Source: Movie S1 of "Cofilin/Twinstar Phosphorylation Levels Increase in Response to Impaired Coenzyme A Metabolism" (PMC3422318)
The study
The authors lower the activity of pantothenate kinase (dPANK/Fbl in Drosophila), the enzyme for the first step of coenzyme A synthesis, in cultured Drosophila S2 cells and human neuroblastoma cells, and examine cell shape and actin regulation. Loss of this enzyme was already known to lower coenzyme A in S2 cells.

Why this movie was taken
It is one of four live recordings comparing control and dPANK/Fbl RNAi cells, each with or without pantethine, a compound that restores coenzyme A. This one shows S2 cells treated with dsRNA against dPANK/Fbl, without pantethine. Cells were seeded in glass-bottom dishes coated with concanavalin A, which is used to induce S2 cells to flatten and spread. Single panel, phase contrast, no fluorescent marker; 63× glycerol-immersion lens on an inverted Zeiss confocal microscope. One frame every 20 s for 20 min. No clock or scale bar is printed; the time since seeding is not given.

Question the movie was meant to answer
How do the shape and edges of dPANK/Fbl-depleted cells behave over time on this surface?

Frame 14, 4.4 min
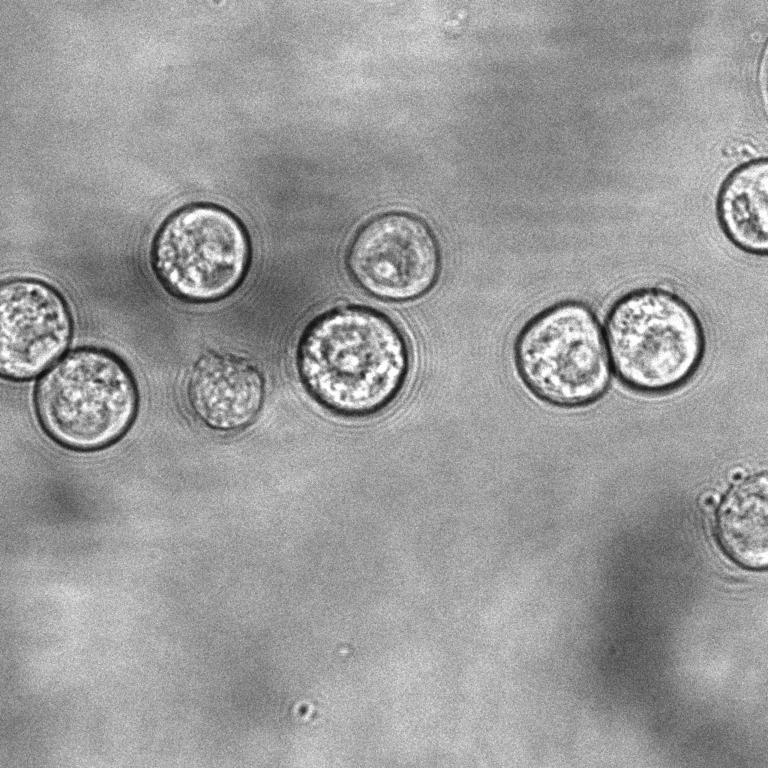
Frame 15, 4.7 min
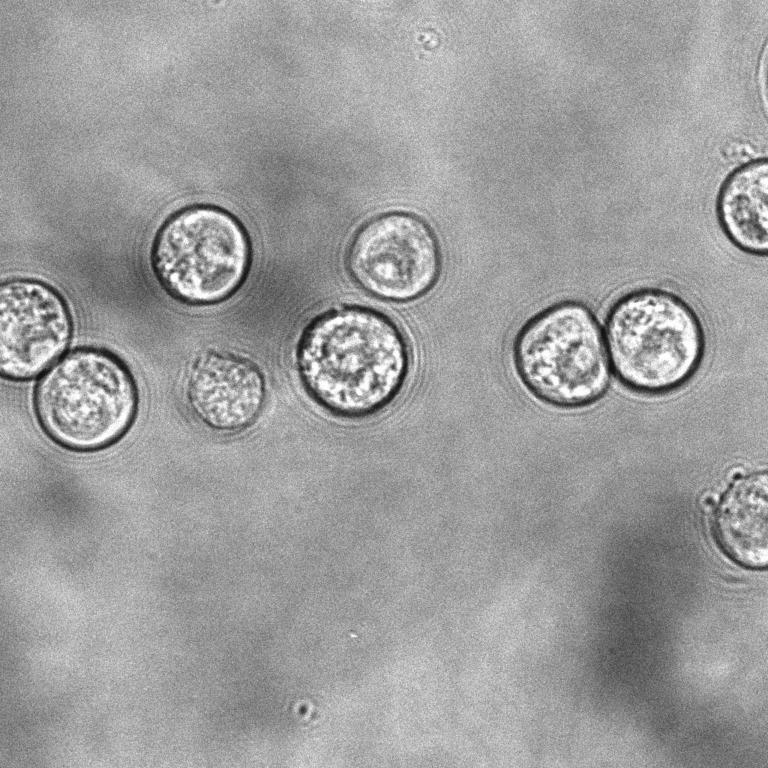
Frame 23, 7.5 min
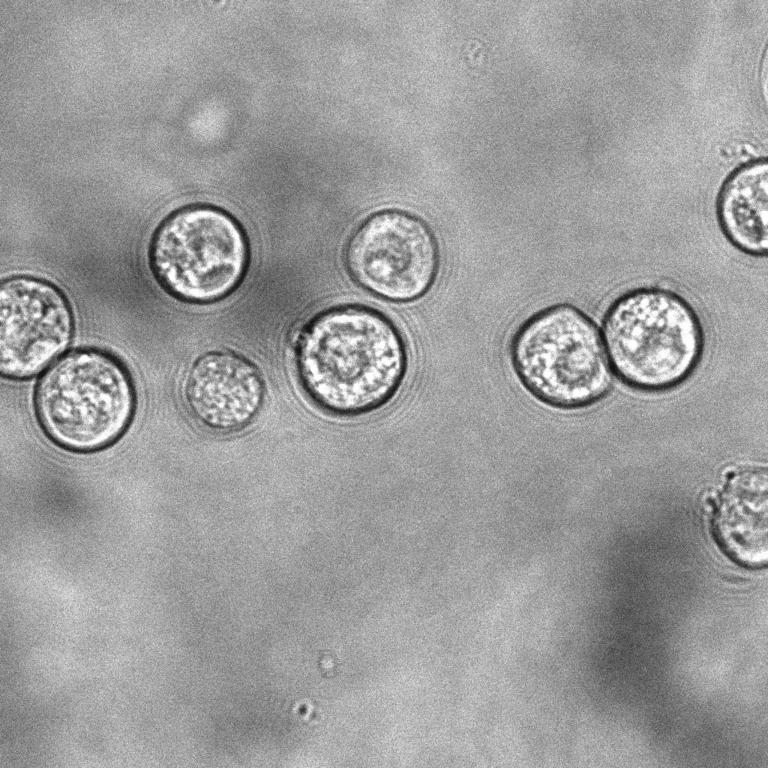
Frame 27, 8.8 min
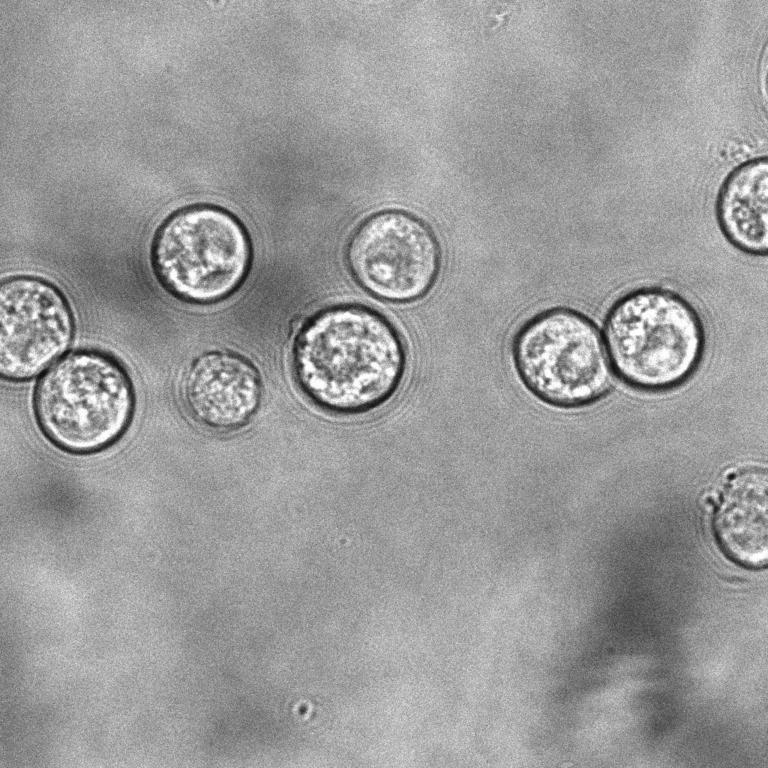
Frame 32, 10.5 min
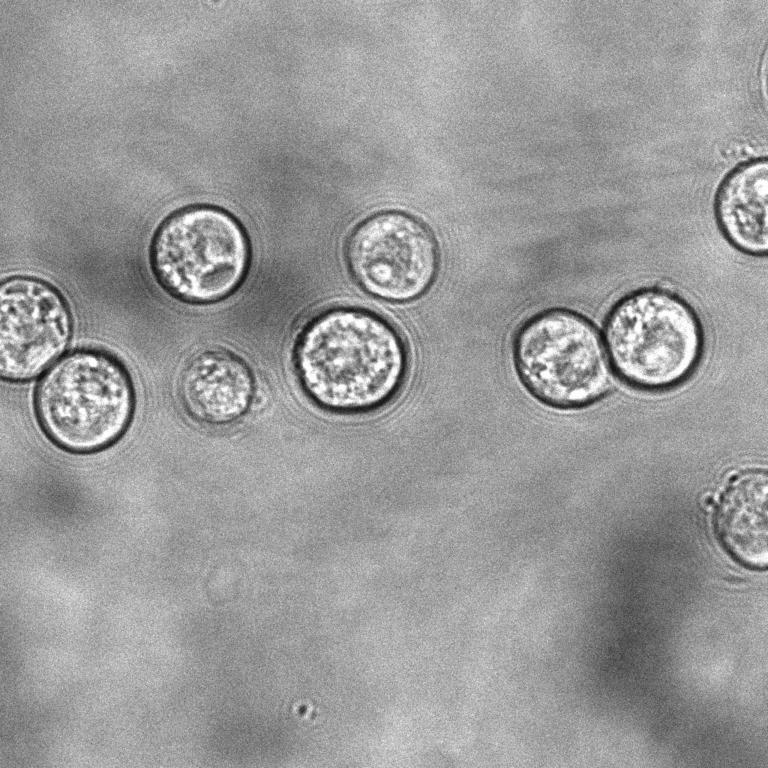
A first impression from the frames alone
The corner seems to travel round the rim while internal landmarks stay put. Seen: the blunt corner lies near the contact side of the top at about 3.4 to 5.1 min, at mid-top at 6.8 to 7.8 min, slightly further from the contact and softened at 8.5 to 9.5 min. After a smooth interval it is on the upper free side at 12.5 to 13.6 min. The probable nucleus stays near the contact and a bright inclusion stays near the bottom, drifting slightly in the opposite rotational sense. In-plane turning of a rigid cell would carry all of them the same way, so this weakens the turning explanation favoured in some notes. Inference: a zone of altered cortical tension or weak attachment may move round the cell slowly, like a circumferential cortical wave. Travelling cortical deformations are known in other rounded cells. The smooth interval means two unrelated corners remain possible.

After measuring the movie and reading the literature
Two drifting corners, not one travelling wave
In one rounded, coenzyme A-starved fly cell touching a neighbour, two blunt corners share the free edge; one slides about 24 degrees while the other and a bright inclusion stay nearly still and then goes back, so there is no single wave circling the cell, and the cause is unknown.

What could not be tested comes first: there are no actin, myosin or adhesion markers, no 3D images and no comparable untreated round cells, so cause and dependence on coenzyme A stay open. The account rests on one cell.

Cells depleted of dPANK/Fbl stay round on concanavalin A. The first reader thought that a corner on one cell of a touching pair travelled round its rim while the interior stayed put. I traced the rim in every frame and plotted curvature against angle and time.

The corner is real, reaching 2.3 times the curvature of a circle. A second edge definition gives the same tracks, and imposed rotations are recovered within one degree. But there are two corners. Corner A, at the top, moves anticlockwise from about 73 to 97 degrees between frames 14 and 26, softens without vanishing, and returns to about 79. Corner B, at the upper left, appears near frame 11 and drifts clockwise from 166 to 132. The corner seen at 12.5-13.6 min is B. One wave running from the contact to the upper left is ruled out; so are two stationary corners. Two long-lived tracks of this kind occur in 1 of 6 traced cells; a pale cell has short ones.

The comparison with the interior is partly right. During A's move (+24 degrees), B changes by -4, lower-left granules by +2 and the inclusion by about 0. Rigid in-plane turning cannot give this. Against full independence, the nuclear side moves +9 and the texture under A +12. Later, in frames 34-50, A, B and the inclusion turn clockwise by 18-22 degrees and most texture by 9-13, but texture beneath the top rim by only 3.5. Such turning is ordinary here: the interiors of all six traced cells turn by 18-40 degrees during the movie, in both senses.

The best reading is local, slow remodelling of cortex or attachment in one cell, on top of common slow turning. Rolling is the main rival. Sharpness shows no loss of focus during A's move, but falls near the inclusion late on, so a late roll remains possible.

The other movies show cells with lamellae and spikes and cannot serve as a test. The paper's Fig. 1D shows a fixed depleted cell with a similar blunt apex, without comment; its radial kymograph cannot show angular motion. Figures S1 and 3 are blots.

Myosin-dependent, irregular deformation of round fibroblasts and travelling curvature peaks in Dictyostelium are known. This is a slow, single example of that kind, of low interest.

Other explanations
1. One travelling circumferential wave (reader's inference): about 3%. For: A shifts relative to the inclusion. Against: the later corner is B, present from about frame 11; A and B move in opposite senses to about frame 33; A reverses.
2. A travelling deformation limited to corner A: about 12%. For: +24 deg in 4 min. Against: a single excursion, less than a tenth of a circuit, then return.
3. Roll about a horizontal axis bringing fixed bumps into focus: about 20%. For: A softens while B strengthens, the lower contact edge opens at frames 19-35, the texture under A moves with it. Against: a focus test shows no loss of sharpness in frames 14-26 (inclusion side 6.5-7.1, nuclear side 5.6-6.2, top 6.2-6.3). Inclusion-side sharpness does fall later, 7.7 to 5.8, so a late roll is not excluded.
4. Rigid in-plane turning for the whole event: excluded for frames 14-26 by B and the inclusion; possible for frames 34-50.
5. Tracing, drift or noise: under 2%.
6. Push from flow or the neighbour: about 3%. The pair axis changes only about 5 deg, but the neighbour's texture turns +27 deg, so weak mechanical coupling is untested.

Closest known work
Nearest: PMC4275901 (passages opened), suspended rounded fibroblasts with slow, irregular, minute-scale shape fluctuations; contractions prevented by blebbistatin. Same: slow irregular deformation of round cells. Differs: mammalian cells, no tracking of rim corners.
PMC3305346 (passages opened): boundary-curvature kymographs of Dictyostelium; curvature peaks travel at about 35 um/min in non-adherent cells; myosin II null cells lack travelling waves. Same: moving curvature peaks by the same kind of measure. Differs: directed, repeated, far faster; here roughly 0.8 um/min (assuming cells about 15 um wide as in Fig. 1H), once, reversing.
PMC2581918 (passages opened): rotation and oscillation of Dictyostelium shape with 2.5-3.5 min periods, with F-actin pseudopods. Differs: no pseudopods or period here.
PMC8253594 (abstract in search only): cofilin/ADF loss raises cortical actin. Plausible link only.
Left as new: one example of two slow corners moving independently on a non-spreading S2 cell.

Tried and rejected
Wrong crop in the first montage, redone in a check. First speck centroid disturbed by debris, replaced by a tight tracker. An analysis script crashed part-way, rerun in a check. Traces of the lower pale cell and the spiky control cells are noisy and were not used. The single-wave reading was rejected. Treating late body turning as special to this cell was rejected after five neighbours also turned. Searches found no S2-cell report of sliding rim corners, within openly licensed titles and abstracts only.

